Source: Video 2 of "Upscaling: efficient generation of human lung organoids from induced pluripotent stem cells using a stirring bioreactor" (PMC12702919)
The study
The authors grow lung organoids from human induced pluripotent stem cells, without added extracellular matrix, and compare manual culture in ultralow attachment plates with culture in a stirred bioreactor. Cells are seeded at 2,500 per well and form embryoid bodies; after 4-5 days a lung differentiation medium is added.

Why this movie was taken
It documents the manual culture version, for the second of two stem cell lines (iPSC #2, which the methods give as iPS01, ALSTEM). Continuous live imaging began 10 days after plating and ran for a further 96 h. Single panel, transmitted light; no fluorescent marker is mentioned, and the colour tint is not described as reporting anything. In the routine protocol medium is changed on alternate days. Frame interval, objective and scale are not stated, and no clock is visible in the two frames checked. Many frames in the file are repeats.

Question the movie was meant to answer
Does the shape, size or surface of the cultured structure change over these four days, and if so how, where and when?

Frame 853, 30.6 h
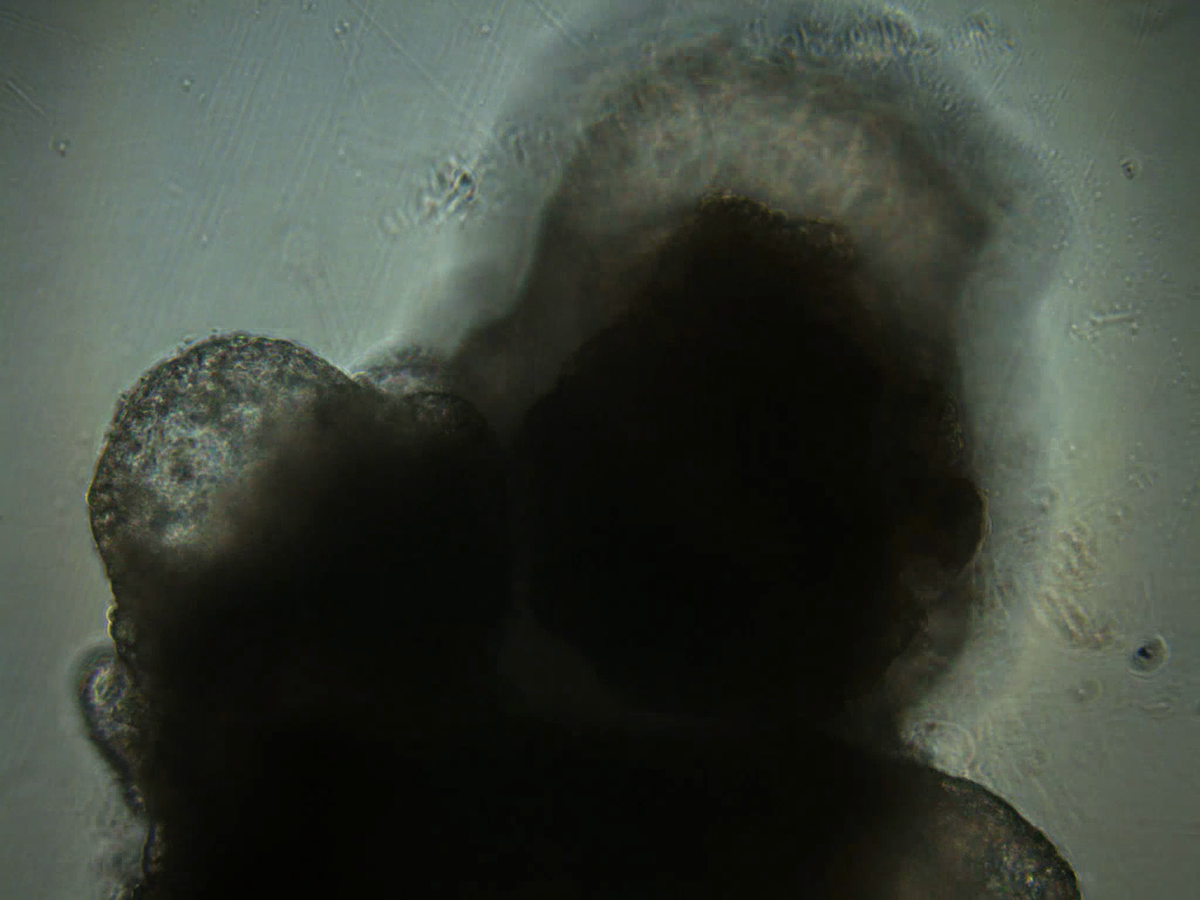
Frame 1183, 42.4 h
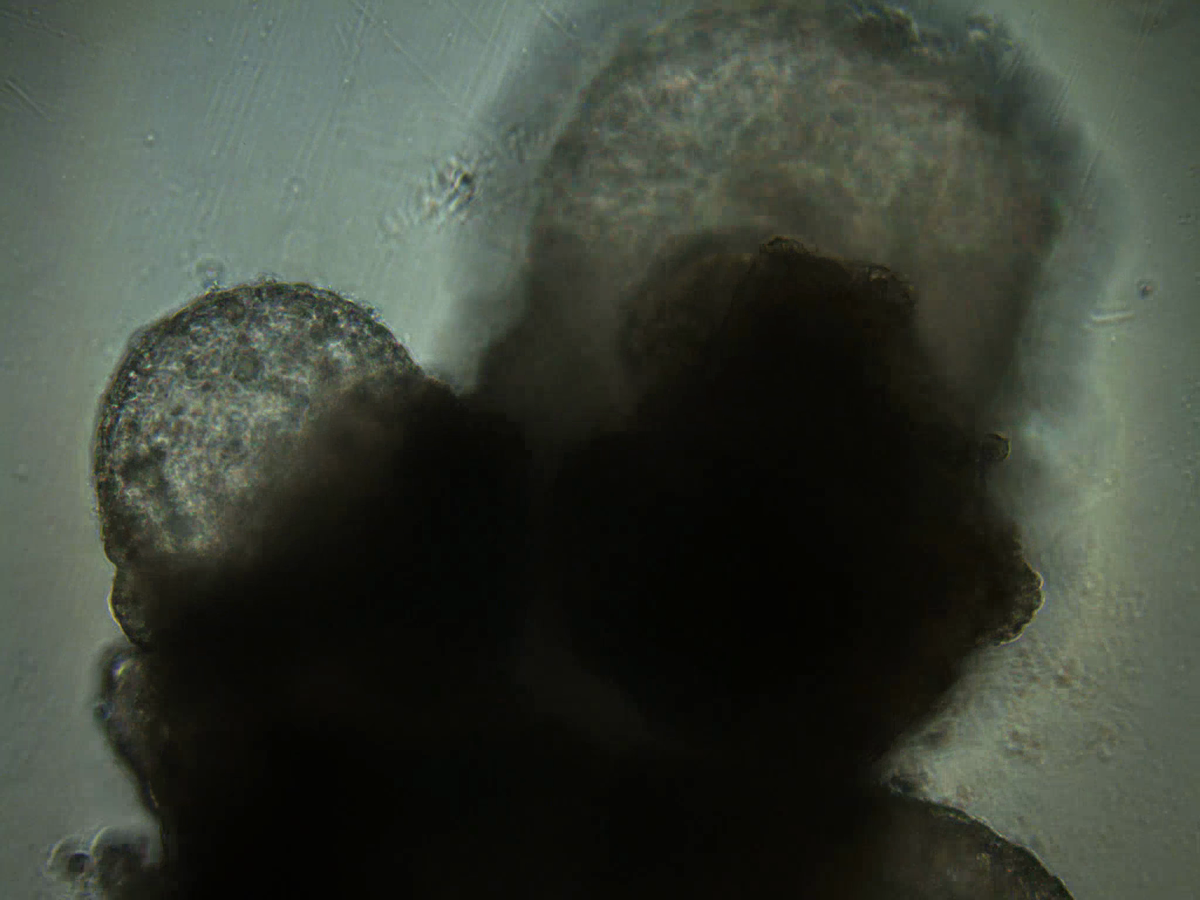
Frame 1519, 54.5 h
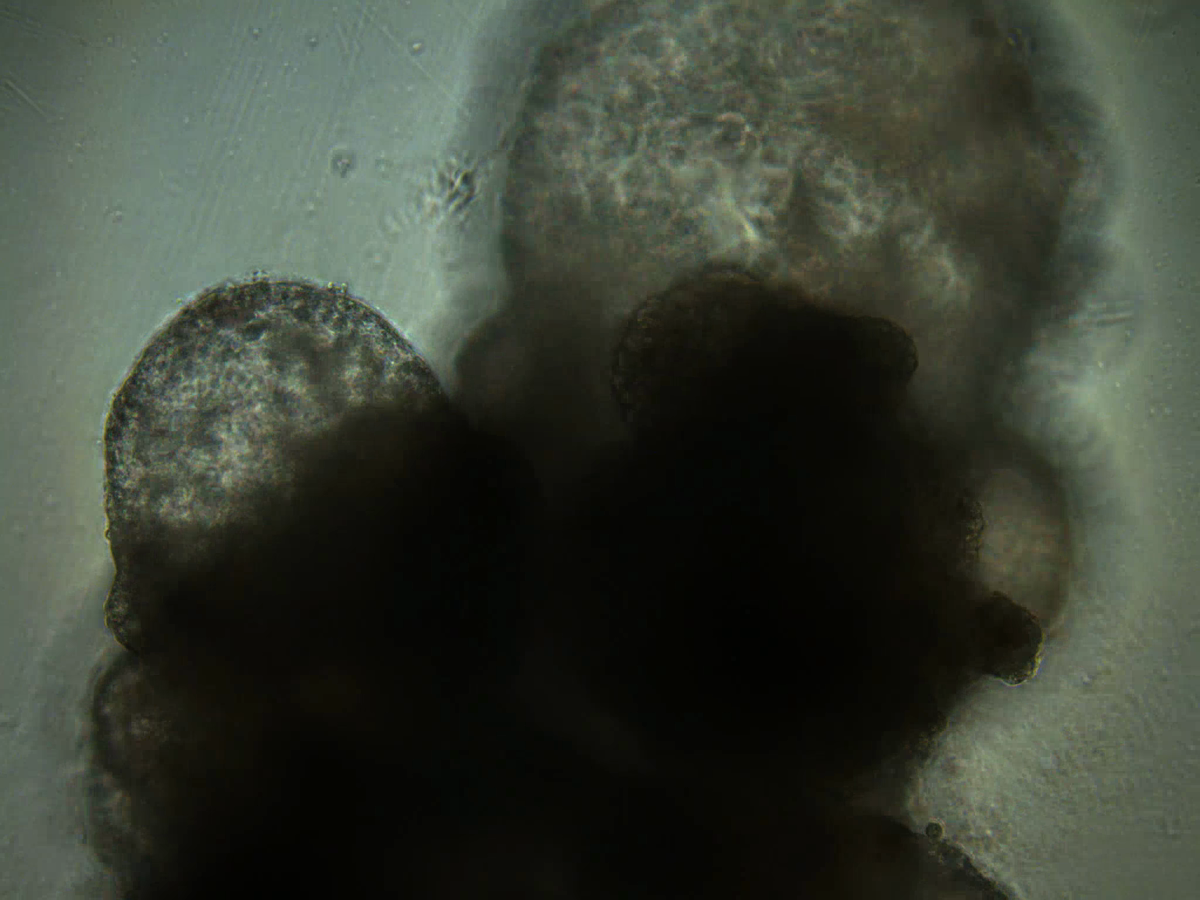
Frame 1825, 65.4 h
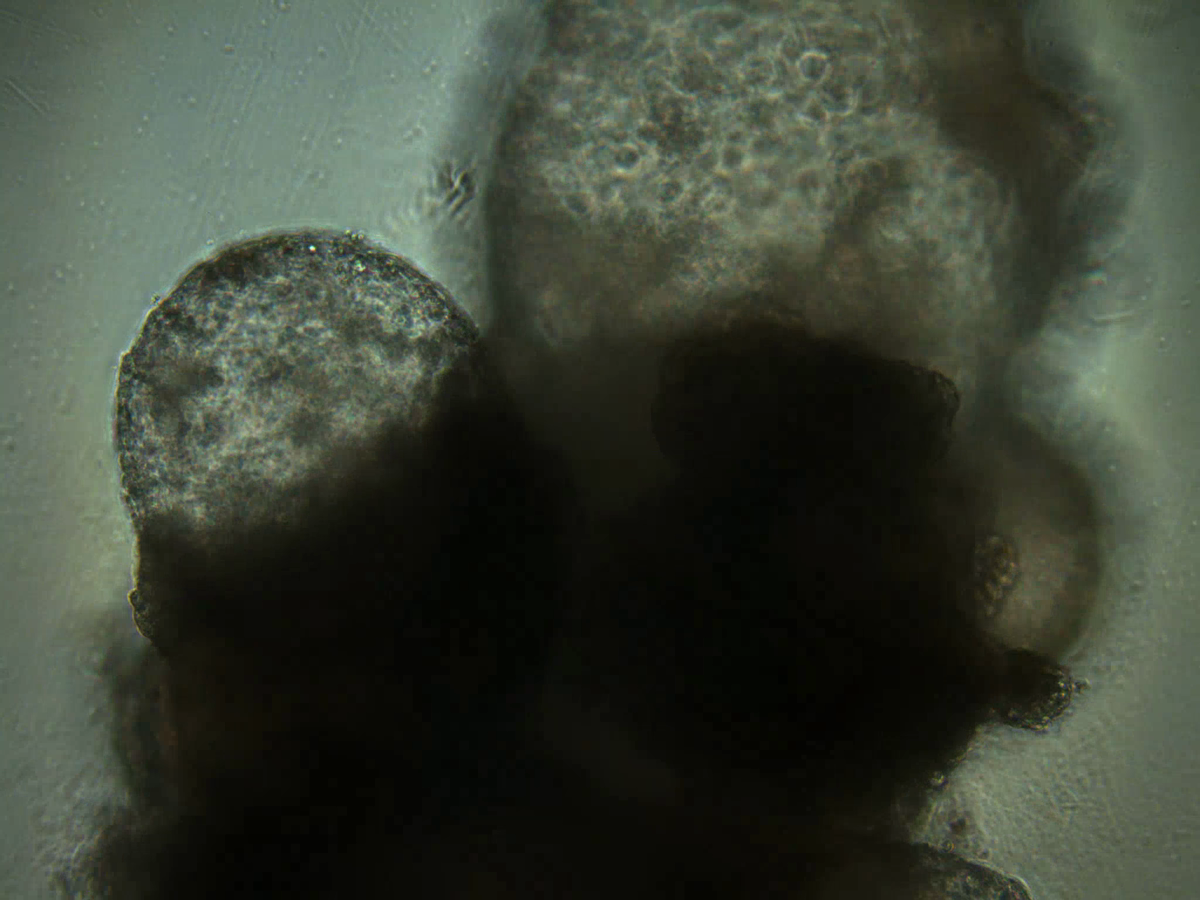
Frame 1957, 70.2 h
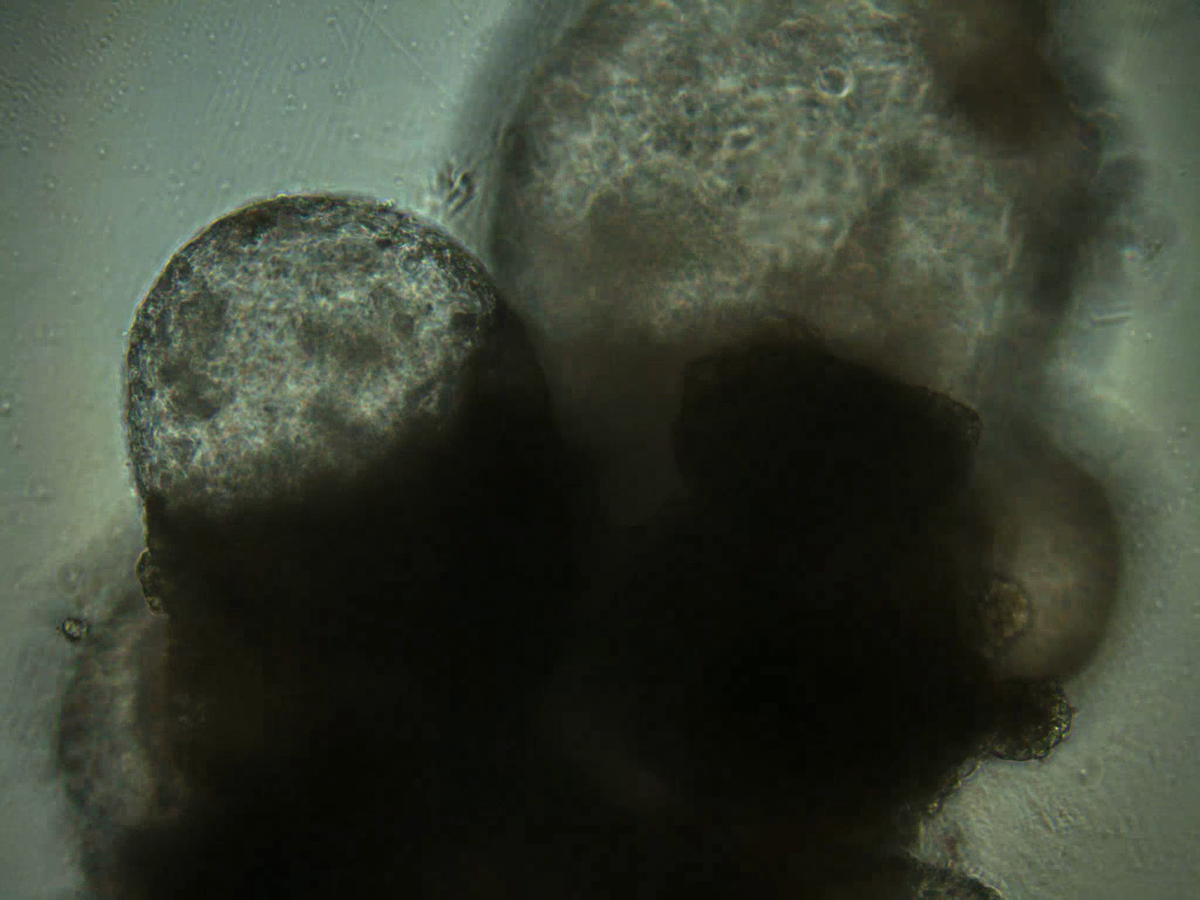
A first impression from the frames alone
Abrupt partial collapse of one dome, then slow re-inflation over about 11 h. Seen: the dome is large and evenly mottled at 42.4 h. It is clearly smaller by 43.9 h and has regained its tip position by about 54.5 h. My notes place the loss (about 15% in radius) within one gap of about 20 minutes near 43.1 h, with the core tip, knob and plate marks nearly still. Known: fluid-filled epithelial cysts and blastocysts can leak, shrink and refill. Inference: the dome is a pressurised, sealed compartment that briefly leaked and was resealed. This physiology is not mentioned in the background. A disturbance of the medium remains possible, because loose cells move around the same time.

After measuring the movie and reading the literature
Lung organoid blister suddenly shrinks, then slowly regrows
A balloon-like bulge on a lab-grown human lung organoid lost about 15% of its radius within one 21-minute gap and took roughly 11 hours to regain it, as a leaking and resealing fluid-filled sac would, although no leak was seen.

No test here can show that fluid left the dome: there is no tracer, section or inhibitor. What is seen is a change of size.

The smaller lobe of this lung organoid ends in a clear dome. At 43.0 h, within one gap of about 21 min, its projected area falls 25% and its fitted radius 26.5 px, against a worst of 6.2 px among the other 63 steps measured. The plate mark and right knob stay within 0.1 px and focus and brightness do not jump. The dome also narrows at 45 and 60 px below its apex, so it shrank rather than only sliding away. It regains 86% of its area by 46.6 h, stays near 90% for hours, and is back to size between 53.8 and 55.6 h.

The same dome drops again at 80.7 h by 12.3 px, the largest of 51 steps, but partly by shifting, with wavering radius and no clean recovery of boxed area afterwards. In Video 1, from the other cell line, one small dome shrinks from 131 to 112 px at 69.2 h and from 129 to 118 px at 95.4 h, while being drawn inward by about 43 and 56 px. It stays small for about 11 h before regrowing. So 4 of 4 measured drops, in 2 domes of 2 cultures, reduce the radius; only 1 of 4 has a cleanly measured full regrowth. The other domes were not all traced.

Leak, reseal and refill is the best fit to fast loss and slow regain in event 1. Evidence against a simple version: displacement in three of the drops, no visible hole, the delayed regrowth in Video 1, and rim depth that does not follow size. Contraction of the tissue is a real rival, since manual organoids contain many smooth-muscle-actin-positive cells. Drainage to an inner cavity could not be tested.

The paper reports no such event. I viewed Figures 1-4 and Supplementary Figure S1; the Discussion only suggests that stirring may collapse vesicles. Pancreas organoids are known to inflate, suddenly collapse and expand again, out of step with each other, over 30 min to 2 h (PMC7903752). What is left as new is a lung organoid lobe doing so without stirring, with regrowth over about 11 h. This is a new case of a known kind.

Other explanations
(a) Contraction of the wall or underlying tissue, possibly pulling the dome inward, about 15% as sole cause. For: strong retraction in Video 1 and some at event 2; smooth-muscle-actin-positive cells are about 40% of manual organoid cells in Figure 4A (read by eye, other time point). Against: an 11 h recovery. It could also trigger a leak.
(b) Drainage into a connected inner cavity, about 10%. The large neighbour's left edge moves about 10 px outward at frame 1201, but its edges jump by up to about 12 px before and 15 px after; its top is out of frame. Neither shown nor excluded.
(c) Tilt, sinking or refocus alone, about 3% for event 1: stable focus and landmarks, width loss. Not excluded as a part of the later drops.
(d) Medium change or handling, about 2% as direct cause of event 1: no stage, focus or brightness jump; times 43.0 and 80.7 h, and 69.2 and 95.4 h, do not fit a 48 h schedule. No log exists. Background brightness does jump at 80.7 h (about 109 to 112); the measuring box is next to the dome that shrank, so handling is less firmly excluded for event 2.
(e) Splice or compression: excluded, the change persists in a continuous scene.

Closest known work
Nearest: PMC7903752 (opened by keyword), pancreas and cholangiocarcinoma organoids. Same: inflation, sudden collapse, re-expansion; modelled as osmotic influx and rupture; repeated in single organoids; not synchronised between organoids. Differs: there an oscillation lasts 30 min to 2 h, in single-lumen spheres in matrix; here regrowth takes about 11 h in one lobe of a matrix-free lung organoid. What is left as new: the lung tissue, the lobe-level event, and the slow regrowth.
PMC10546075 (opened): human blastocysts collapse and usually re-expand; mechanism unclear. Different tissue.
PMC8664257 (abstract only): osmotic inflation cycles in Hydra.
PMC10094586, PMC11764749 (abstracts only): CFTR or swelling assays in lung organoids.
PMC11657174 (opened by keyword): same group's protocol; no match for collapse, lumen or fluid.

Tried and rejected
Whole-frame difference did not flag the event (4.34 at frame 1201, below the 95th percentile 4.57). Phase correlation of dome texture gave near 0 at the event although the outline moved, so it is blind to this change and not used. Rim depth as a sign of wall relaxation: withdrawn. Neighbour swelling as a fluid sink: within noise. Video 1 bottom lobe at 9.6 h is a sideways shift and the 44.4 h band a tilt or refocus; not counted. Plate-mark tracking is invalid after about 66 h because tissue covers it. "Neighbours unaffected" rests on overlays by eye, not on a trace of every dome.

